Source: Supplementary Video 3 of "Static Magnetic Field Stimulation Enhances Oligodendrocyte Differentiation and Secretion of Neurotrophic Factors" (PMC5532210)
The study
The authors expose cultured human oligodendrocyte precursor cells (OPCs), derived from induced pluripotent stem cells, to a 0.3 T static magnetic field for 2 hours a day over 2 weeks, and compare them with unexposed cells for differentiation, secretion of neurotrophic factors, calcium and myelination.

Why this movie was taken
It is one of four representative calcium imaging videos. The cells are loaded with Fluo-4 AM (green, brighter when intracellular calcium rises) and filmed on a confocal microscope. Per the methods, recordings last 2 min at 5 s intervals, with 15 mM KCl added at 30 s to depolarise the cells. This file has 49 frames, more than that interval would give, so the time per frame is unsure. Single panel; no clock, label or scale bar is visible in the frames shown. The conditions tested were field-exposed or control OPCs, each with or without 15 min in 10 µM nifedipine, an L-type calcium channel blocker; which one this video shows is not stated.

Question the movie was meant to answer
Does intracellular calcium in these cells change after KCl is added, and if so in which cells, when and by how much?

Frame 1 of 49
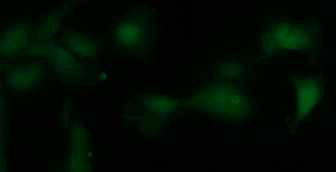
These human oligodendrocyte precursor cells are probably at rest, holding cytosolic calcium low before the potassium challenge. Fluo-4 glows weakly in nearly every soma, in a loose group of rounded and elongated cells and in more isolated neighbours. One pair seems to be linked by a thin process, which fits the extended shape of precursors, though contact between the two cells can't be confirmed at this resolution.

In OPCs generally, potassium conductances keep the membrane strongly negative, while pumps and exchangers hold free calcium near 100 nM against a millimolar level outside. Raising external potassium shifts the potassium equilibrium potential and depolarises the membrane, which can open voltage-gated calcium channels, including the L-type channels that nifedipine blocks. The calcium that enters may be amplified by release from the endoplasmic reticulum, and in OPCs such signals influence process growth and differentiation. The KCl test therefore asks how much calcium entry depolarisation can drive.

The wedge-shaped cell is the brightest, followed by the broad, lobed cell beside it and then the isolated rounded cell. Fluo-4 is a single-wavelength dye, so uneven loading or cell thickness could explain this as well as higher resting calcium. Each cell's own later change is the useful measure. One frame cannot show whether these cells were field-exposed or nifedipine-treated.

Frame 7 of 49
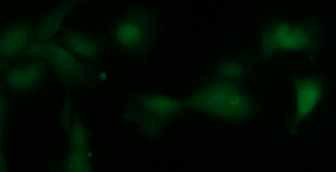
The precursors hold their calcium steady through these seven frames: Fluo-4 stays close to its starting level in every soma, and no cell shows a clear transient or a wave passing to a neighbour. The wedge-shaped cell may be marginally brighter by the end, but the difference is about as small as the variation between neighbouring frames, so I would not call it a response.

This flat baseline suggests that calcium leaking in is balanced by extrusion and by uptake into stores, with little spontaneous activity on this timescale. It also means the brighter cells did not owe their signal to a brief transient caught in frame 1, though uneven dye loading and a higher resting calcium both remain possible.

The cells have probably not yet met the KCl. At 5 s per frame it would arrive about now, but if 49 frames span 2 min it is due around frame 13. The lack of response therefore says nothing yet about nifedipine or field exposure.

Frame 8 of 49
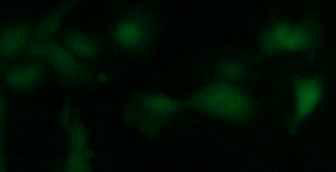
The precursors have probably just met the KCl, and none answers yet with a calcium rise. Between these two frames the dark space around the cells nearly doubles in background, and small sharp points, such as the spot beside the cluster and the ring in the larger linked cell, blur at once. A change in every part of the field at the same moment, in cell-free areas too, points to liquid entering the dish and disturbing focus, not to calcium inside cells.

Several somas dim slightly in the same step: the broad, lobed cell next to the wedge-shaped one loses about 9%, and the smaller linked cell and one cluster cell about 6 to 7%. Because the blur is shared, I would not read this as calcium being cleared. The wedge-shaped cell also stops its possible slight gain.

At 5 s per frame, frame 7 falls at 30 s and this frame at 35 s, just when the methods place the KCl, so the disturbance supports the 5 s clock. Voltage-gated channels open within milliseconds, but the added potassium must still mix and reach the cells, so one flat frame cannot separate a weak or blocked response from a delayed one.

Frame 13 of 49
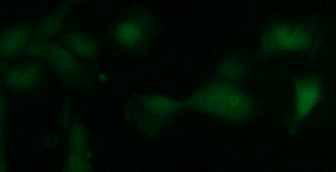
The precursors do not answer the probable KCl addition: no soma rises above its starting Fluo-4 level by more than a few percent through frame 13. The wedge-shaped cell stays within about 2% of its baseline, while the broad, lobed cell, the isolated rounded cell, the smaller linked cell and most of the cluster stay about 5 to 9% below theirs. No rise starts in one cell and spreads to another. The small spot beside the cluster and the ring in the larger linked cell sharpen again without the surrounding cytoplasm brightening, which suggests focus is partly recovering after the disturbance at frame 8.

If that disturbance was the KCl, about 25 to 30 s have now passed at 5 s per frame. In two companion recordings, some cells brighten from the very frame of a similar disturbance and reach between 1.5 and nearly 8 times their baseline within about 25 s. The same stimulus can therefore raise calcium in this type of culture, and Fluo-4 can report it. Here the flat signal suggests blocked or few channels, or that the stimulus did not reach these cells well.

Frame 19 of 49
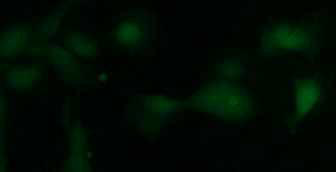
The precursors still show no calcium rise, and most now drift slightly dimmer. From frame 13 to frame 19 the cluster cells, the elongated cell below them and the isolated rounded cell fall by a few percent more, and the wedge-shaped cell begins to dim too, so that the somas average about 7% below their starting Fluo-4 level. No transient appears and no wave passes between neighbours. The slow, shared decline is probably bleaching, dye loss or focus drift; a true fall in calcium is possible but can't be told apart with this dye.

If KCl entered at the frame 8 disturbance, it has been present for nearly a minute. Voltage-gated entry usually shows within seconds of depolarisation, so a strong, synchronous response is absent. Nifedipine block would explain this, but so would sparse channels: 15 mM KCl probably depolarises OPCs only to around −55 mV, near the foot of L-type activation, whereas work on OPCs in mouse brain slices used 50 mM [PMC6916379]. Weak depolarisation alone is a poorer explanation, because some cells in companion recordings respond strongly. The condition remains undecided.

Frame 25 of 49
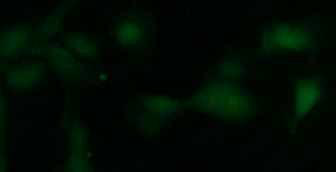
The precursors still show no calcium response; they continue to dim slowly. By frame 25 the wedge-shaped cell has lost about 9% of its starting Fluo-4 signal, the isolated rounded cell about 14%, and the somas together about 10%. No cell shows a sustained rise, a transient followed by recovery, or spread to a neighbour. Many cells fade gradually and together, which fits bleaching, dye loss or focus drift better than calcium clearance in particular cells. Cells that do not respond in companion recordings fade too, in one of them already before the KCl.

If KCl entered at the frame 8 disturbance, it has now been present for 85 to 90 s, and this frame ends the stated 2 min. Slow mixing has become a weak explanation. Any calcium entering is probably small enough for pumps and exchangers to remove without a visible rise in the soma. L-type block by nifedipine or few functional channels would both look like this. Entry confined to thin processes could also be missed, since these are barely resolved.

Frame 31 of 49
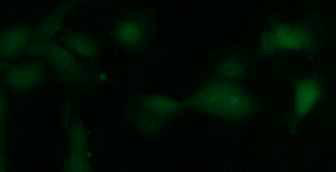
The precursors show no delayed response through frame 31, and their slow dimming has levelled off: the somas together stay about 10% below their starting Fluo-4 level, with the wedge-shaped cell nearly steady and the cluster cells moving by only 1 to 2%. A tiny ring persists in one place within the larger cell of the linked pair. It could be a vesicle or a particle over the cell, but the surrounding cytoplasm does not brighten with it, so it gives no evidence of a calcium signal.

If KCl entered at the frame 8 disturbance, it has been present for about 2 min, and the movie has outrun the stated recording time. The continued quiet also argues against a slower, large somatic rise from store release or reversed sodium-calcium exchange, another entry route known in OPCs. It still cannot separate nifedipine block from sparse channels. A loss of about 10%, whether from bleaching or focus, could mask a rise of a few percent but not a large one.

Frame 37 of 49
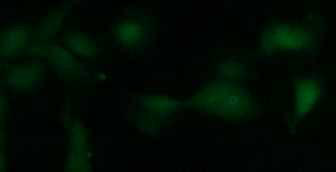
The precursors remain quiet through frame 37. The somas together stay about 10% below their starting Fluo-4 level; the broad, lobed cell and a few cluster cells regain 2 to 4%, while the larger linked cell loses about 2%. These changes are slow, small and in opposite directions, and no cell exceeds its level before the KCl by more than about 2%, so I would not call any of them a calcium response. The tiny ring in the larger linked cell stays in one place without the cytoplasm around it brightening.

If KCl entered at the frame 8 disturbance, it has been present for about 2.5 min, so a first response is becoming unlikely. In other cells, held depolarisation progressively inactivates many voltage-gated calcium channels, and low-voltage T-type channels inactivate within a fraction of a second. A brief, small entry through T-type channels could therefore have been cleared between frames. What the movie argues against is a large, sustained somatic rise; nifedipine block remains one possible reason among several.

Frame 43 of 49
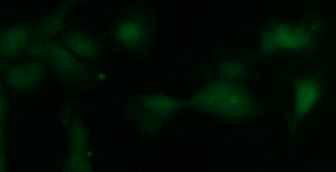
The precursors stay quiet through frame 43. Fluo-4 shows no sustained rise in the wedge-shaped cell, the isolated rounded cell, the linked pair or the cluster, and no late oscillation begins in a single cell. The larger linked cell dims by about 4% and the wedge-shaped cell by 1 to 2%, while the elongated cell below the cluster holds steady; none of this is clear enough to read as calcium falling.

If KCl entered at the frame 8 disturbance, it has been present for about 3 min. Because cells of different shape and resting brightness all fail to rise, a shared cause is likely: probably L-type block, or low channel expression across these cells. Chance is also possible, since in one companion recording only a few cells in a crowded field respond, and about eleven somas here could all be non-responders. If nifedipine is present, the quiet would also suggest that routes it spares, such as T-type channels or reversed sodium-calcium exchange, add little to somatic calcium. No cell here has shown a clear rise, so this movie by itself does not confirm that its dye could report one.

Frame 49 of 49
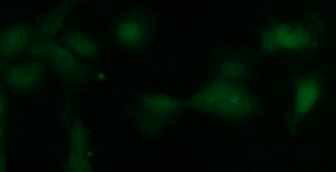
The precursors end the recording without a calcium response, with most somas about 5 to 15% below their starting Fluo-4 level. From frame 43 to 49 one cluster cell and the faint cell beside the linked pair gain about 4%, but neither ends more than a few percent above where it began, and no late transient or spread between neighbours appears.

For the movie's question, no soma shows a clear rise at any time, including about 3.5 min after the disturbance at frame 8 that probably marks the KCl. The cells also keep their shape and most of their dye, so they are probably intact, and dye leakage is an unlikely reason for the silence.

Depolarisation therefore probably drove too little calcium entry to outpace clearance visibly. Two companion recordings show that some cells in this study can respond strongly to the same protocol, which makes nifedipine block a good candidate here. Unblocked cells with few L-type channels would look the same, so neither the blocker nor field exposure can be read from this movie. An ionophore such as ionomycin at the end would show whether the dye in these particular cells can still respond.

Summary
These human oligodendrocyte precursor cells keep cytosolic calcium low by balancing leak against extrusion and uptake into stores. In OPCs generally, raised external potassium depolarises the membrane and can open voltage-gated calcium channels, including L-type ones. Fluo-4 brightens if entry outpaces clearance.

Here no cell tips that balance visibly. Fluo-4 is steady from frame 1 to frame 7. At frame 8 the cell-free background nearly doubles and fine detail blurs, while several somas dim by 6 to 9%: probably the KCl entering and disturbing focus. The somas then fade slowly to about 10% below their starting level by frame 25 and stay there to frame 49, with no sustained rise, oscillation or spread between neighbours. The shared fade is probably focus drift, bleaching or dye loss, though a small fall in calcium can't be excluded. The cells keep their shape and most of their dye, so they are probably intact.

At 5 s per frame the disturbance falls between 30 and 35 s, as the methods state, and the movie runs 4 min, about 3.5 min of it after KCl. The companion recordings have 25 frames, exactly 2 min at that interval, which supports this clock without proving it.

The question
No cell shows a clear somatic calcium rise after KCl, so no responding cell, onset or amplitude can be given. Frames 1 and 7 show the level before the disturbance; frames 8, 13, 25 and 49 show the same somas level or slightly dimmer after it. The same kind of step appears in all three companion recordings. In Videos 1 and 2 some cells rise at or soon after it, to about 1.7 to 2 times baseline in the first and more than 8 times in the second; in Video 4 nearly all cells stay flat and one brightens late. So the stimulus and dye can work in this study, and here a large, sustained rise is absent. Small rises lost in the fade, transients between frames and entry confined to processes remain possible. Nifedipine block fits well, but few functional channels, or a sample of about eleven non-responding cells, would look the same, so the condition cannot be identified from this movie.

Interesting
First, the wedge-shaped cell stays the brightest throughout, followed by the lobed cell beside it and then the isolated rounded cell. This could reflect higher resting calcium or a different maturation state, but dye loading or thickness is at least as likely. I am sure of the ranking, not its cause. Ratiometric Fura-2 imaging, then staining for PDGFRα and O4, would test it.

Second, the linked pair keeps a thin bridge from frame 1 to frame 49. It could be a process contact or a remnant of recent division; confidence in true continuity is low. Membrane labelling, midbody staining and dye transfer would distinguish these.

Third, no clear spontaneous transients appear, even in the seven frames before the disturbance, although OPCs elsewhere can show them. The cells could be quiet because of their stage, the culture conditions or a blocker, or the activity may lie in unresolved processes. I am moderately sure for large somatic events only. Longer, faster recordings at higher magnification, with and without nifedipine and ending with ionomycin, would test this.

